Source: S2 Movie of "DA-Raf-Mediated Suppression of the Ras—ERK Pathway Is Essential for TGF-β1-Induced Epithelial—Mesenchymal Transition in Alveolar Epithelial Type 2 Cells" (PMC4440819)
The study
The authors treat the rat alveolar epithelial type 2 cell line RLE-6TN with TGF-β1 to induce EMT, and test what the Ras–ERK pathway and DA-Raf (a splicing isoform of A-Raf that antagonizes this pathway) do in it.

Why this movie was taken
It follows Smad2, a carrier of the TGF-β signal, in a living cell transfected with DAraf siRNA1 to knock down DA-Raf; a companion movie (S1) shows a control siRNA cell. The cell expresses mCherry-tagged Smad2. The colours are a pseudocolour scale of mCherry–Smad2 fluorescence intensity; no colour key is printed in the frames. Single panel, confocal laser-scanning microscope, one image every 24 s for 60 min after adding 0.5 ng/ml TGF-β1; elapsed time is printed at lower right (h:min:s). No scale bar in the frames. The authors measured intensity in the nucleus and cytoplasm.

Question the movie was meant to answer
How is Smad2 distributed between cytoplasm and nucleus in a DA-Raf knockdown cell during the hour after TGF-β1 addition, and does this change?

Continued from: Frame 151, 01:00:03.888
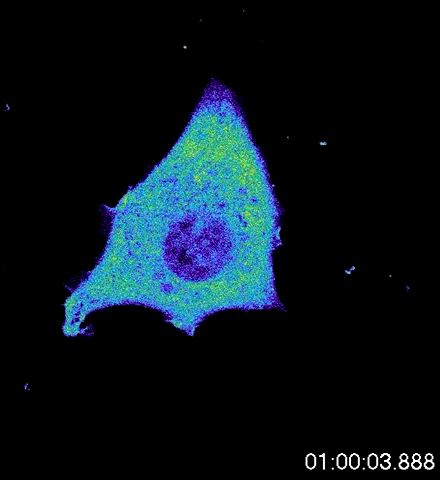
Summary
Smad2 normally shuttles through nuclear pores. TGF-β1 receptors phosphorylate it, and phospho-Smad2 with Smad4 then accumulates in the nucleus. In this DA-Raf knockdown cell, mCherry–Smad2 stayed mainly cytoplasmic for the whole hour, but a small nuclear pool built up slowly. The nucleus was darkest at about 8–11 minutes, began to brighten at about 16, and rose in small steps to the end. Focus shifts add swings on top (about 28, 31, 36, 41–42, 46, 49 and 59 minutes): nuclear signal jumps as particles outside the cell brighten, and an envelope groove comes into section. The slow rise remains when frames of similar particle brightness are compared, and probable nucleoli stay dark while the nucleoplasm brightens.

The cell was far from inert. Its margins broke into Smad2-filled blebs at about 6–8 minutes and smoothed between about 12 and 16. Activity then concentrated at the corners and, later, the flanks, where ruffles rose and folded back between taut, concave edges. Ruffles at the lower-left corner enclosed a space at about 30 minutes, which became a round vacuole by 32, moved inward, shrank and was lost at about 53. Ruffling continued at the end.

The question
Smad2 is strongly excluded from the nucleus at the start (00:00) and remains predominantly cytoplasmic at 27:15, 47:39 and 60:03. It does change: on an uncalibrated reading of the display scale, nuclear signal goes from about one fifth of the cytoplasmic level near ten minutes to about half in the last ten minutes. The cytoplasm dims slightly over the same period, through bleaching, focus or transfer. Frames with similar particle brightness (for example 27:15, 33:39, 40:03 and 56:03) show the nuclear rise clearly, and at 48:03, far from the substrate, an evenly brighter nucleoplasm surrounds dark nucleoli. This answers the question for this cell: slow, partial import, not strict exclusion.

The companion control cell starts with similar exclusion and shows a similar early rise, but its nucleus pulls ahead after about half an hour, equals the cytoplasm by about 44 minutes and exceeds it by the end. The difference between these two cells is therefore large. MAP kinase phosphorylation of the Smad linker can reduce nuclear accumulation [PMC3292837], although in fibroblasts ERK linker phosphorylation instead prolongs Smad signalling [PMC3412844]. Neither ERK activity nor Smad2 phosphorylation is visible, and one cell per condition cannot establish the cause.

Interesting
1. The cell probably takes up medium by macropinocytosis: ruffles closed, the space rounded, moved inward and shrank (30–53 minutes), as macropinosomes do elsewhere [PMC4179697]. A similar vacuole near the tip at 00:00 also moved inward and disappeared by ten minutes, so uptake was probably under way before TGF-β1. I am fairly confident of uptake, not of its cause. Fluorescent dextran in control and knockdown cells, with or without TGF-β1 or MEK inhibitor, would test it.

2. The cell's margin blebs and recovers (about 6–16 minutes). The event is clear; a Smad-independent Rho or Rac response is a guess, and handling or imaging stress fits equally. Vehicle addition, ROCK or Rac inhibitors and an F-actin reporter would separate these.

3. The nucleus shows a recurring streak joining its upper edge, probably an envelope groove holding cytoplasm; I am moderately confident. It could inflate whole-nucleus measurements of import on top of the genuine, diffuse rise. Z-stacks with a lamin marker and an inert cytoplasmic fluorophore would test this and correct the nuclear measurements.

